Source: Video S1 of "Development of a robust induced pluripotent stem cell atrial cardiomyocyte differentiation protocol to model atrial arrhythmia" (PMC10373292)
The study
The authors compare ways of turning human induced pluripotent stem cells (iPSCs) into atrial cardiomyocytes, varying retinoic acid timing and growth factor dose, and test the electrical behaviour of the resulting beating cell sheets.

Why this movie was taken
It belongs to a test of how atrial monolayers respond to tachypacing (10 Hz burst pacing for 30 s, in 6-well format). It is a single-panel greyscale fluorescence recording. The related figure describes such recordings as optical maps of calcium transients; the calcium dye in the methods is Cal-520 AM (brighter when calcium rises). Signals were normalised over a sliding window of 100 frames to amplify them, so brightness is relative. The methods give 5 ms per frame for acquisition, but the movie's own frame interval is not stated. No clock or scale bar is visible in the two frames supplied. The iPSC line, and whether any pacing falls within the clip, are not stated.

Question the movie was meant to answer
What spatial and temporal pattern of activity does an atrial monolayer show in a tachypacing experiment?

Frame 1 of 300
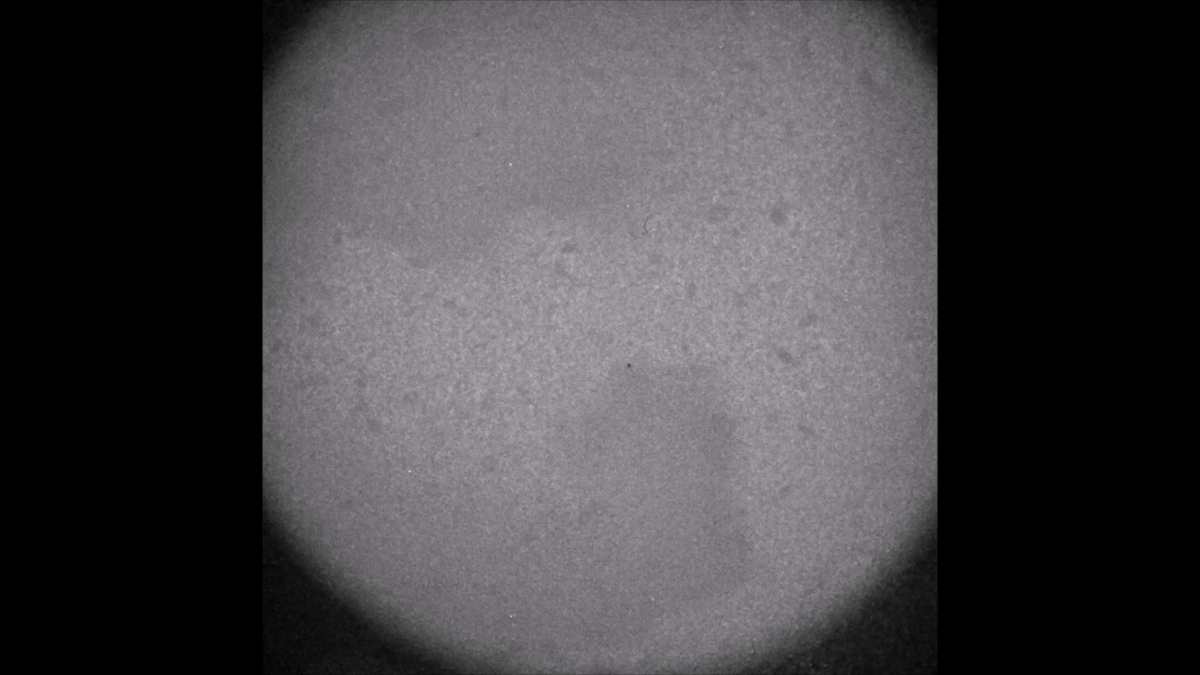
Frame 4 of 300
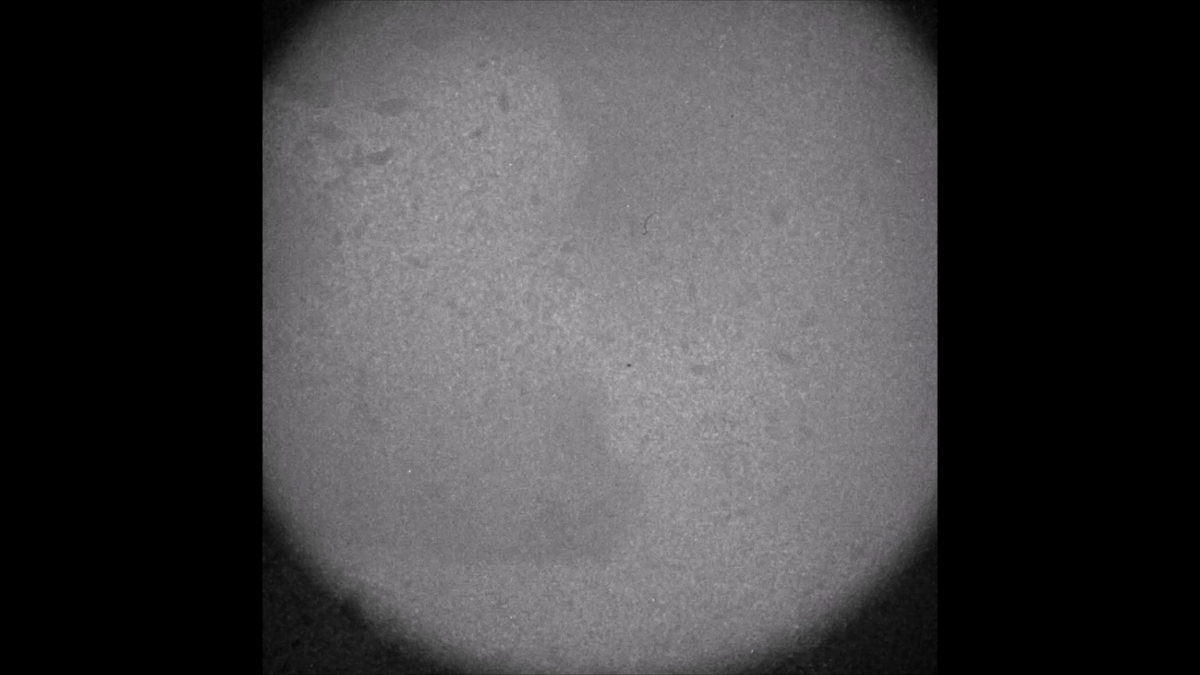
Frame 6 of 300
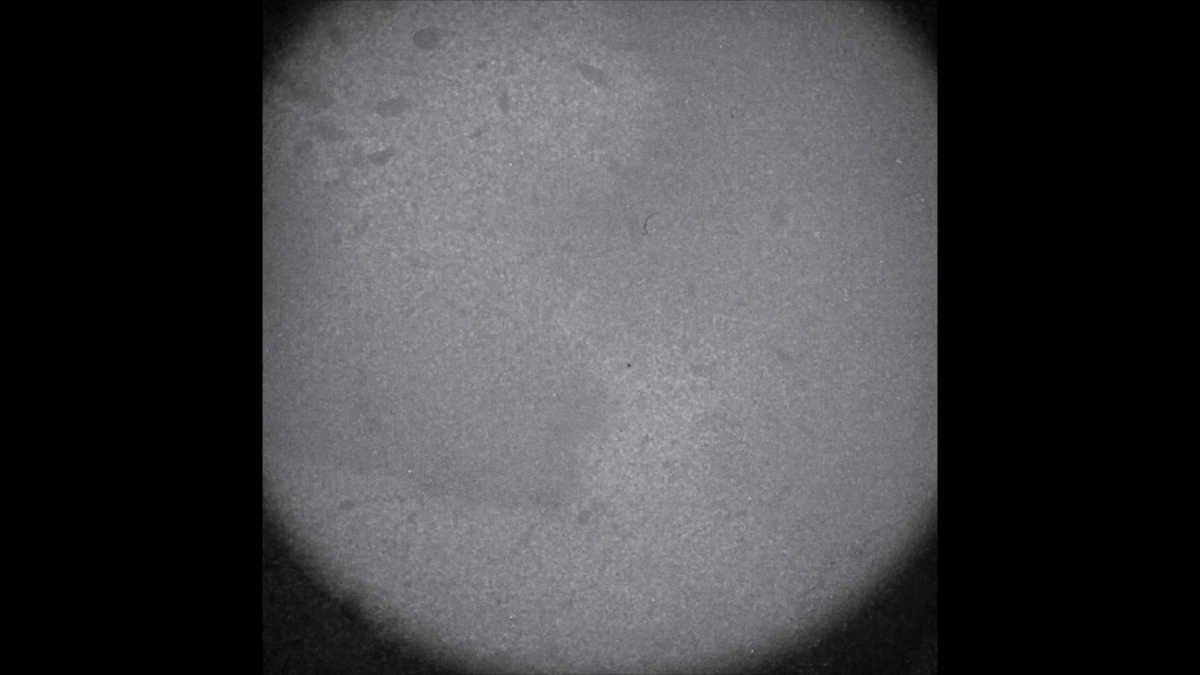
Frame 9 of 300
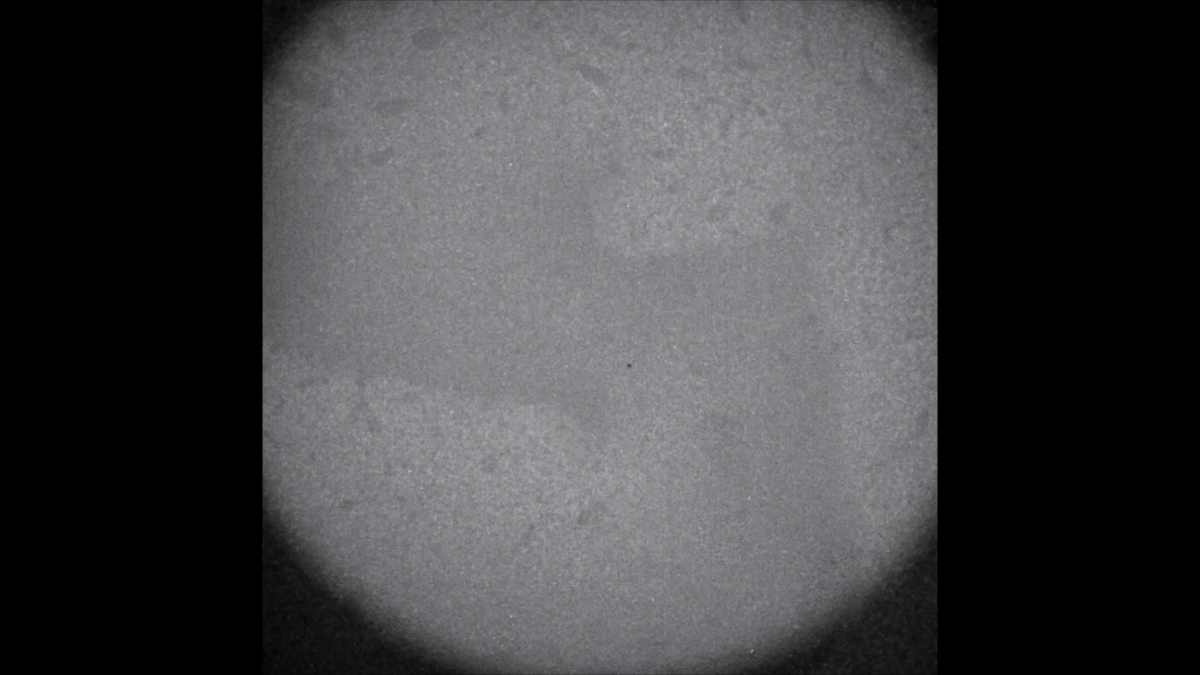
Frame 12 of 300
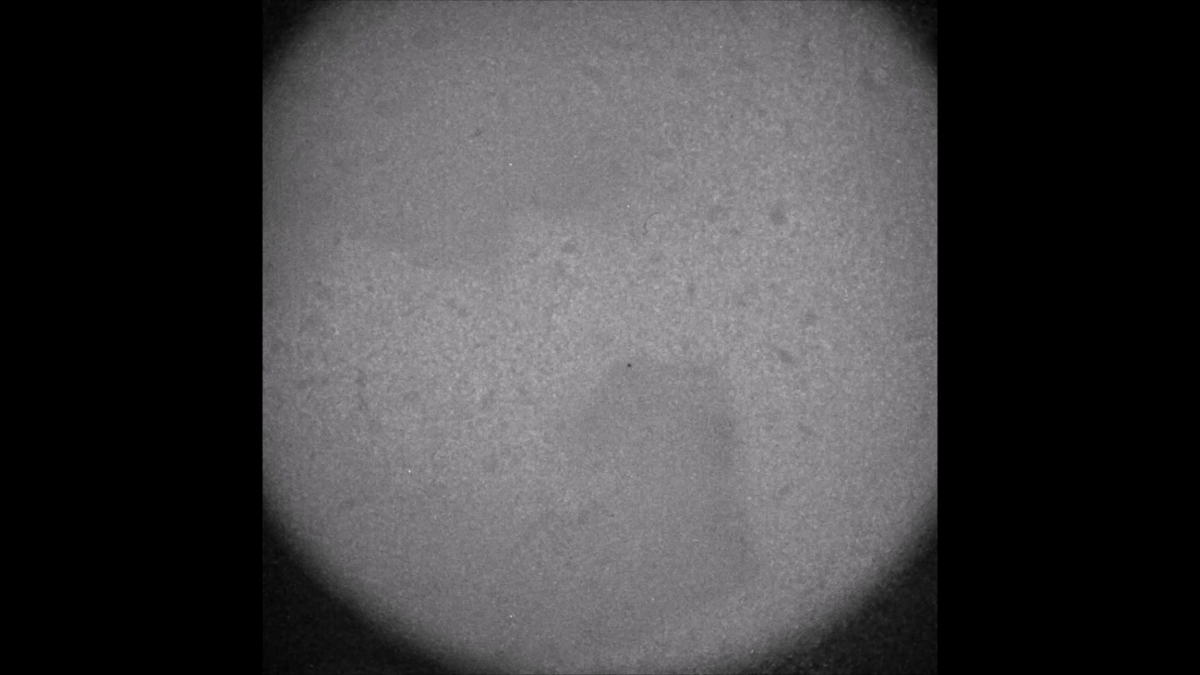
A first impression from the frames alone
Fronts exchange rotors at every central collision, so a wave may be handed from one pivot to the other each cycle. The front climbing the near flank ends at the lower turning point before contact (frames 43, 120, 197, 231). After the inner ends fuse, the near-flank front continues into the upper sheet around the upper pivot, while the far-side front enters the tongue around the lower pivot (frames 12, 69, 154, 265). The two rotors thus work as a relay, not two closed private circuits. By topology, two same-handed singularities enclosed by one loop give two turns of phase around it, so a wave would need about two cycles to circle the pair if it could be followed outside. This could explain their common period without either capturing the other.

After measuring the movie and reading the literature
Twin heart-cell rotors swap wavefronts every turn
In one sheet of human stem-cell-derived atrial heart cells, two waves rotating the same way meet head-on between their pivots and traded outer halves in 27 of 27 turns, but computer-drawn rotors that do not interact trade them too, so the swap does not show that either rotor depends on the other.

What could not be tested comes first: nothing in this material blocks the bridge between the rotors or removes one of them, so whether either depends on the other is open.

What is seen is clear, in one recording. Two pivots turn clockwise side by side. The phase winds once around each and twice around the pair in 297 of 298 frames, and zero times around an empty patch. When the fronts meet between the pivots, their far ends change owner in one frame: the front from the left edge leaves the lower pivot and joins the upper, and the front from the lower right goes the other way. This happened 27 times in about 27 turns, at four of four phase levels. The authors' phase map of the same recording shows it. A second recording gives 28 candidates, unchecked by eye.

The meaning is modest. Drawn same-handed spirals with no interaction swap about once per turn as well; an opposite-handed pair never does. Geometry alone predicts the swap, so it is not evidence of a relay.

I then asked where the waves come from, tracing activation back one cycle. At 50 px, 48 of 48 paths return to their own pivot, for both rotors, early and late. Drawn fields with built-in feeding or circulation around the pair fail this at 50 px, so the test can see a relay; at 30 px it cannot exclude circulation. The cores therefore look self-contained. Against a fully private reading, the lower rotor's outer sheet takes 10-22 of 48 paths from the upper, and late in the clip the upper's takes 4-17 from the lower at 90-110 px. Waves from outside the view also enter. Outer exchange is real, then, but uneven, and its exact size depends on smoothing.

The two-cycle circuit is half supported. The winding of two is measured, but waves arriving from the right break the path every turn. The rotors made 25.97 and 26.01 turns and kept a lag that moved slightly when the pivots shifted. Equal tissue properties or ordinary entrainment would do this (inference); linking it to the swap is unsupported.

The paper shows frames on either side of a swap (Fig. 5B) without comment. It says the singularities 'eventually collide'; in this clip they stay at least 166 px apart. A simulation paper already names frontal collision of two open waves giving two new ones. The nearest experimental paper, on multi-arm spirals in cardiac cultures, could not be opened. This is a clean, well-counted case of a known kind.

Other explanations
1. Mutual physical relay, each rotor sustained by the other (0.05). Test: activation traced back one cycle from 48 points per ring. Against it: 48 of 48 paths stay at their own pivot at 30 and 50 px, both pivots, early and late; early, the upper ring receives 0 of 48 from the lower at every radius to 110 px. The test can see feeding: in synthetic fields built with it, 27-33 of 48 paths of the fed ring came from the other pivot even at 30 px. It is blind at 30 px to a wave circulating the pair (48 of 48 own), but at 50 px that field drops to 33 and 21 of 48 own, so the 50 px result is the informative one.
For some exchange: the lower ring at 70-110 px receives 11-12 of 48 paths from the upper pivot early and 10-22 late, whereas the no-relay synthetic gave 0 of 48 at the lower ring and 6 of 48 only at 110 px for the upper. Late, the upper ring receives 4-17 of 48 from the lower at 90-110 px. So outer exchange is present, one-way early and two-way late.
2. Swap explains the common period (0.05). Equal turns and a nearly steady lag fit equal tissue properties or mutual entrainment; not separable here.
3. One wave circling the pair in two cycles: not testable in view (0.3 that it would hold if all the well were seen). Winding is two, but phase runs backwards on the right border, -0.93 to -0.79 cycle, incoming waves meet the upper front near x=550 px, and the upper front's end jumps from top edge to lower right each turn.
4. Processing artefact (under 0.03): four levels agree, the authors' separate phase map agrees, empty loop gives 0.

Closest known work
Nearest opened: PMC13686894 (passages), simulated atrial fibrillation. Its 'open wave collision' is 'two open waves collide frontally with one another and produce two new open waves', number unchanged. Same: the class of event. Different: simulation; the passages do not give a once-per-turn swap of a stable same-handed pair. Left as new: only the count in a human iPSC atrial sheet and the uneven outer feeding.
PMC3732196 (passages): multi-armed spirals from same-direction spirals in a neuron network model; no swap in passages read. It cites Vasiev 1997 and Bursac 2004 'Multiarm spirals in a two-dimensional cardiac substrate'.
PMC524429 (Bursac 2004): tried, not available, so the nearest experimental work is unread and could remove what is left as new.
PMC12665521 (passages): boundary indices above 1 in simulated AF; no swap in passages read.
PMC8226329 (search result only): two waves in one circuit in a patient; here two pivots.

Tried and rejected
Swap as proof of coupling: non-interacting synthetic spirals swap. Core-level relay: 0 of 48 paths cross at 30-50 px, with positive controls that do cross. The 30 px ring alone as evidence: rejected, because a pair-circulating field also gives 48 of 48 there. One-level artefact: rejected. Two-cycle tracking: broken on the right. Ray counts vary with smoothing (late upper ring at 110 px, 12 versus 17 of 48 from the lower) and some paths end in flat regions, up to 20 of 48 late. My first draft said half or more of the lower ring's paths came from outside; that holds early at 90-110 px but late at 70 px it is only 1-9 of 48. No wave speed or period in ms is claimed, as the movie's frame interval is not stated.

